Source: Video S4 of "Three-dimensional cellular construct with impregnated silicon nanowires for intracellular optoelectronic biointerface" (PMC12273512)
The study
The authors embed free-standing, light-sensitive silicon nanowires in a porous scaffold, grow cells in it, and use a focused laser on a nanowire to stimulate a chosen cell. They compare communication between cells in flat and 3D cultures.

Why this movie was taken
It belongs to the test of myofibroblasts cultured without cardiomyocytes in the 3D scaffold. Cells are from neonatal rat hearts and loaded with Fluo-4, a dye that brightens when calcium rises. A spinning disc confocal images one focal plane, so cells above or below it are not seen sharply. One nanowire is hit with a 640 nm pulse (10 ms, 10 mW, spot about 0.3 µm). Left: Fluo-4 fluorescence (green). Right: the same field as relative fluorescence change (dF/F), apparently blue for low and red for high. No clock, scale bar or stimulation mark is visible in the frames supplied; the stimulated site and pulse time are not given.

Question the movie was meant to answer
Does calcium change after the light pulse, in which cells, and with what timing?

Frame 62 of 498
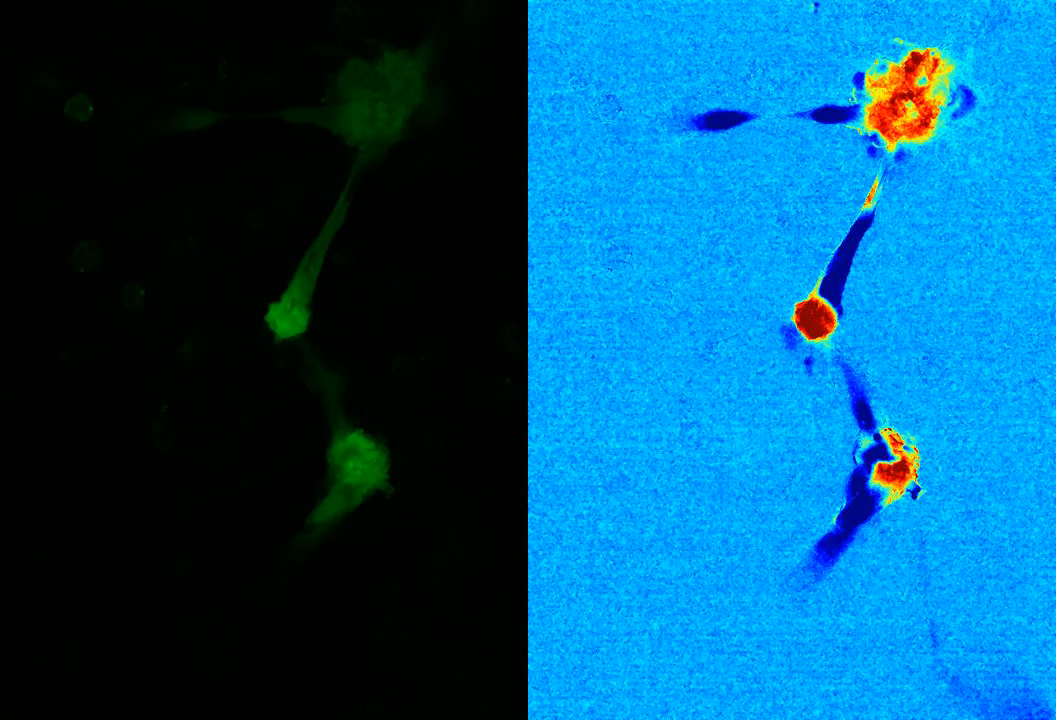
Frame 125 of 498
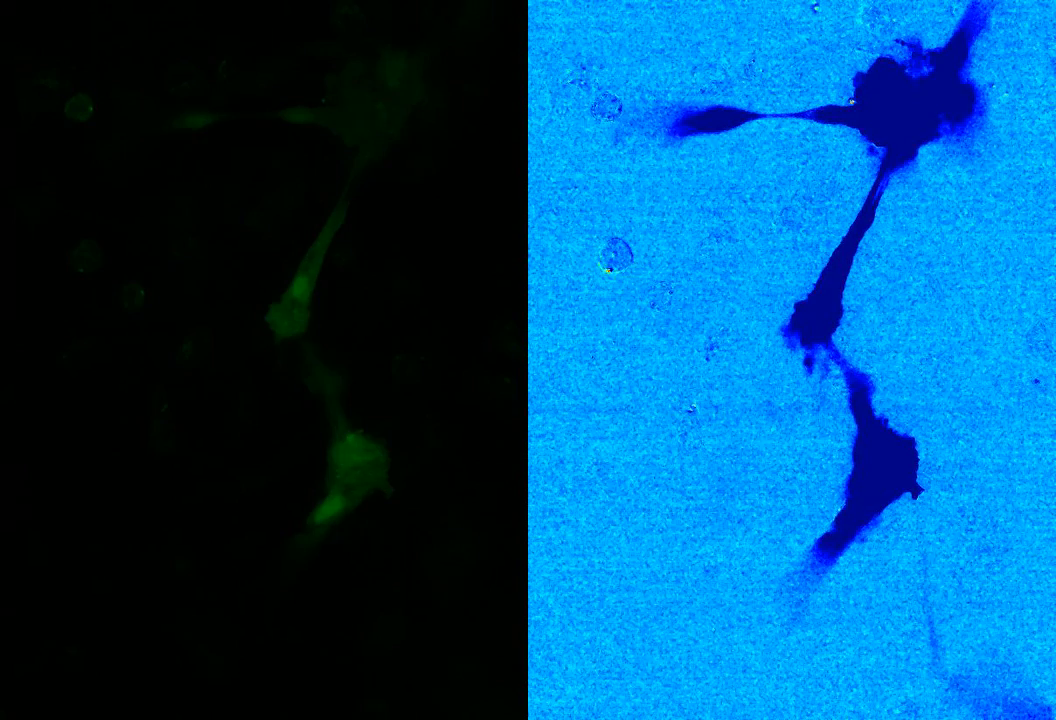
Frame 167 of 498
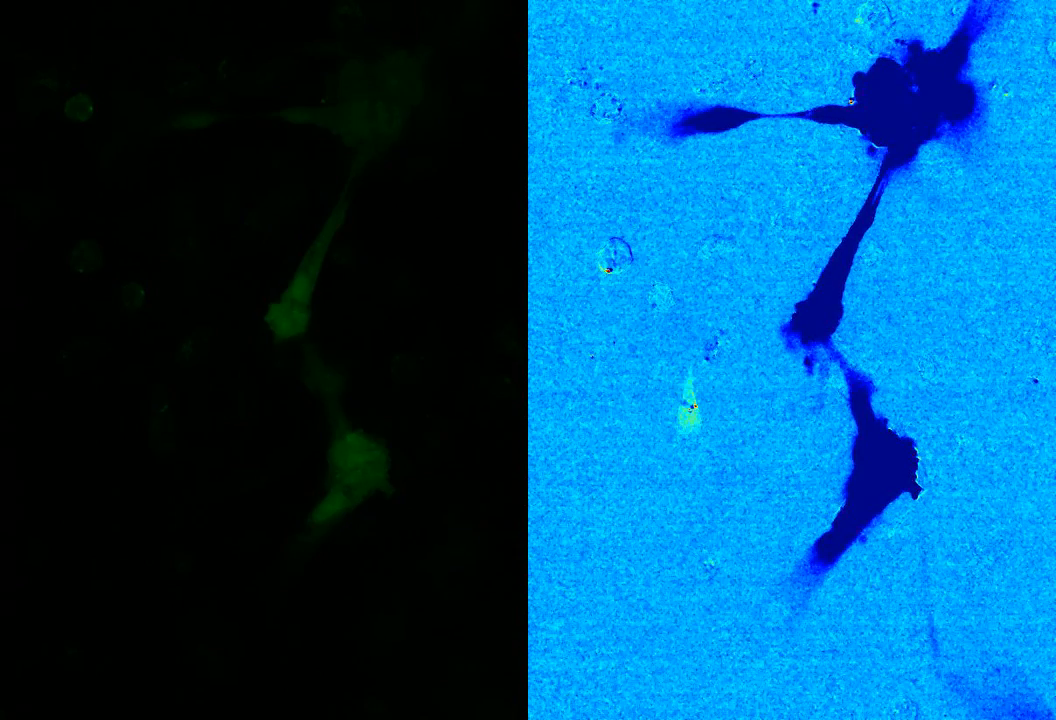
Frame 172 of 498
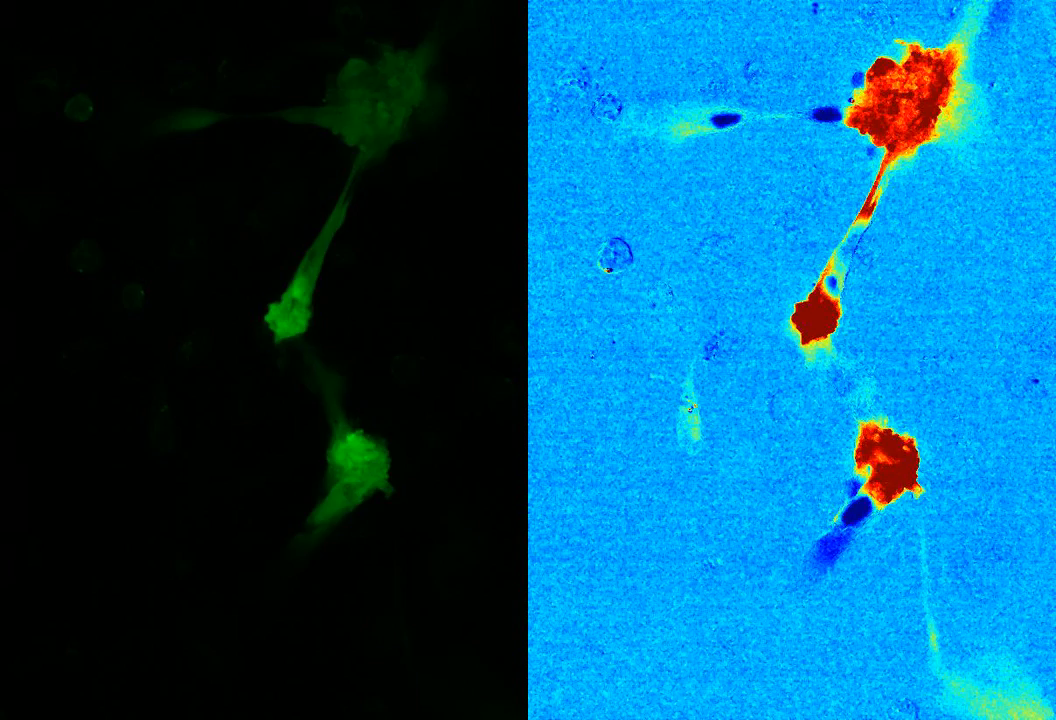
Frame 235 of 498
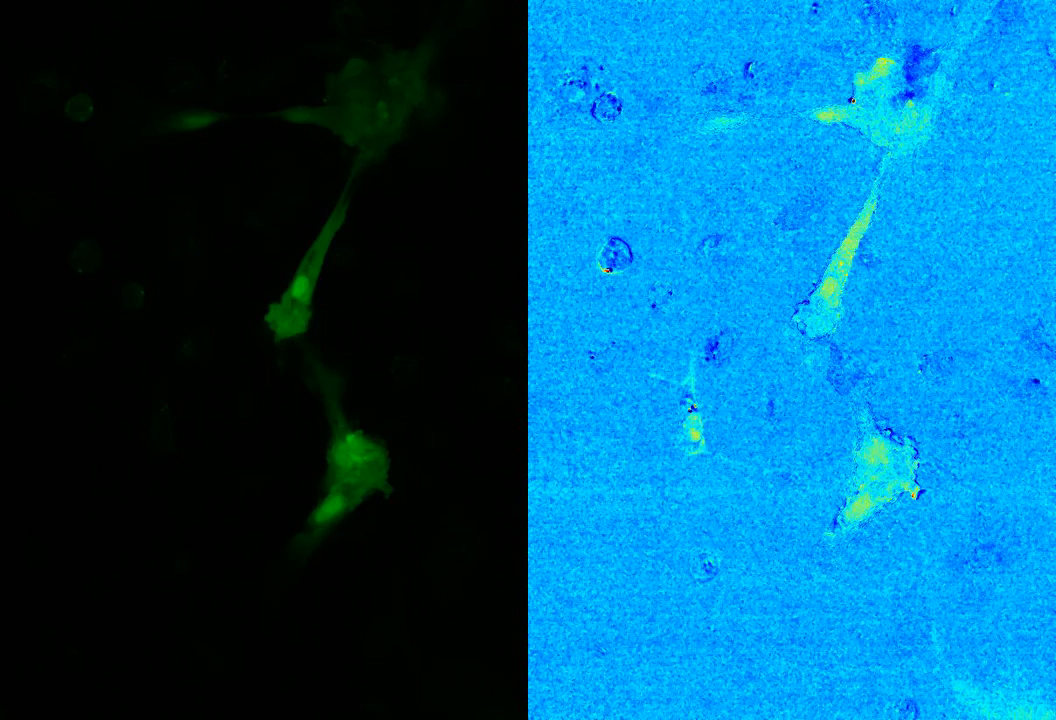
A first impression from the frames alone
Active phases alternate short and long, and the two short ones repeat almost beat for beat. Seen, using the peaks recorded in the notes: the phase starting near 62 peaks at about 64, 80, 87, 95 and 103, and the one near 279 at about 281, 297, 304, 313 and 321. Every peak is 217-218 frames apart. The phases starting near 169 and 363 have more beats and shut down only near 250 and 440. Activity therefore lasts roughly 45, 80, 45 and 77 frames. The first beat is followed by a pause of about 16 frames (about 24 in the second phase), then faster beats. This is not copied footage: at 279-321 the isolated cell is raised and surrounding bodies have shifted, unlike at 62-103. Inference: a deterministic burst programme with a carry-over variable, such as store calcium, ion load or channel inactivation, could give an every-other-burst pattern. The notes describe two rhythms but not this alternation. Only four complete phases exist, so chance is possible.

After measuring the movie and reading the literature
Heart-cell bursts vary; one coincides with light pulse
Beating rat heart cells in one recording fired four complete bursts, short, long, short and long, but the first long one began with the light pulse and the second faltered midway, so an every-other-burst programme is not shown.

The test this finding needs, a long run of unstimulated bursts, does not exist in these files. What follows rests on one network and four complete bursts.

These are not myofibroblasts in a scaffold. Field, ROIs and trace match the paper's Fig. 6A: cardiomyocytes and myofibroblasts cultured flat. On the paper's account the bright clusters are cardiomyocytes; the dim cell that rises at frame 167 is the stimulated myofibroblast.

The durations are right: about 47, 81, 48 and 77 frames, or 1.6, 2.7, 1.6 and 2.6 s. At a low cut-off the order holds in all three clusters. Bursts 1 and 3 also resemble each other, with lags of 216.4-218.9 frames in the pooled trace and 214-219 in single clusters, and are not copied footage.

Yet the short bursts have no private script. Four of five bursts open alike: a large first transient, a pause of about 14-16 frames, then beats 7-8 frames apart. Bursts 3 (short) and 4 (long) agree as well as 1 and 3 do (rms 1.5 and 1.4 frames). Regular beating makes such agreement common: 74% of simulated pairs if intervals are regular, 17-25% from the full pool.

The two long bursts are not clearly one kind. Burst 2 begins in the same image as the myofibroblast's response and has a longer first interval, 20-27 frames depending on the cluster. Burst 4 opens normally, sags to 0.37 and 0.28 of peak in the upper cluster, and stops after two late intervals of over 13 frames. It may be a burst that nearly ended and re-fired. Against this, it is unbroken at a 0.2 cut-off in all clusters and at 0.4 in the lowest, and burst 3 also dips below 0.45 in two. Given two long and two short, alternation arises one time in three.

Did the pulse cause burst 2? It is one event. A random pulse would precede one of five onsets this closely 5% of the time, or 14% if aimed at silence. The stimulated cell steps up at no other onset.

The paper's plot shows short, long, short and ends near 11 s; the video reaches about 16.6 s and contains burst 4. Later beats in burst 2 are 7.7 frames apart, against 7.5 and 7.7 in bursts 1 and 3. In this recording, burst length and beat rate alone are therefore weak evidence for an effect of the pulse; the onset fits coupling but does not prove it.

Pauses between runs of faster beats are known in neonatal rat cultures (PMC4452796). Alternation is not established; carry-over of calcium or ions is untested.

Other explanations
1. True every-other-burst alternation with a carry-over variable (about 7%). For: 4 of 4 durations alternate, robust to cut-off at 0.2. Against: n = 4, 1 in 3 by chance; burst 2 is confounded with the pulse; the long bursts 2 and 4 differ in opening and ending.
2. Rest-dependent length (about 13%). For: gaps 33, 60.5, 28.5, 37 precede 47.5, 81, 48.5, 77 (Spearman 0.8). Against: p = 0.2, n = 4.
3. The pulse accounts for the long burst (the paper's reading; about 20% as main cause of burst 2's length and different opening, leaving burst 4 as chance). For: onset coincidence, 1 of 1 pulse; only burst 2 has the longer first interval. Against: burst 4 is about as long with no step in the stimulated cell; later beats are 7.7 frames apart in burst 2 against 7.5 and 7.7 in bursts 1 and 3, so not faster. The stimulated cell stays raised during bursts 3 and 4, so a slow after-effect is not excluded, yet burst 3 is short.
4. Copied or spliced footage: rejected.

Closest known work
Nearest opened: PMC4452796 (passages): neonatal rat cardiomyocyte monolayers with occasional pauses between bursts of faster beats, and activity above 3 Hz on glass. Same cell type and similar bursting; the passages read report no alternation.
PMC12273512 (opened): the same recording; short-long-short plotted, fourth burst not plotted.
PMC9541716 (passage): murine cultures with runs of short intervals and longer pauses; no alternation in the passage.
PMC21500 (Bub et al. 1998, 'Bursting calcium rotors in cultured cardiac myocyte monolayers'): could not be opened; known only from its title in a reference list.
Left as new: only that the unplotted part of this video holds one more long burst. No new biology is established.

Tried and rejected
Copied or spliced frames: rejected.
Bottom-right cell as driver of burst 4's last beats: it rejoins at 423, after the network peak at 420.7, so no evidence of driving.
Faster beating after the pulse: not seen.
Beat match as proof of a programme: simulated pairs align within 2.6 frames in 74% of draws from the regular interval pool, 17-25% from the full pool (11-16% within 2 frames).
A clean 'burst 4 is two events' claim: weakened by the cut-off sweep.
A hidden beat in burst 2's pause: none in the three clusters before 194; the bottom-right cell has a small bump at 185 (0.07 of amplitude against noise of 0.037), unresolved.
Second pulse: no step in the stimulated cell at other onsets. A pulse elsewhere would be missed: the largest rises outside the mask lie by the upper cluster at all 5 onsets.

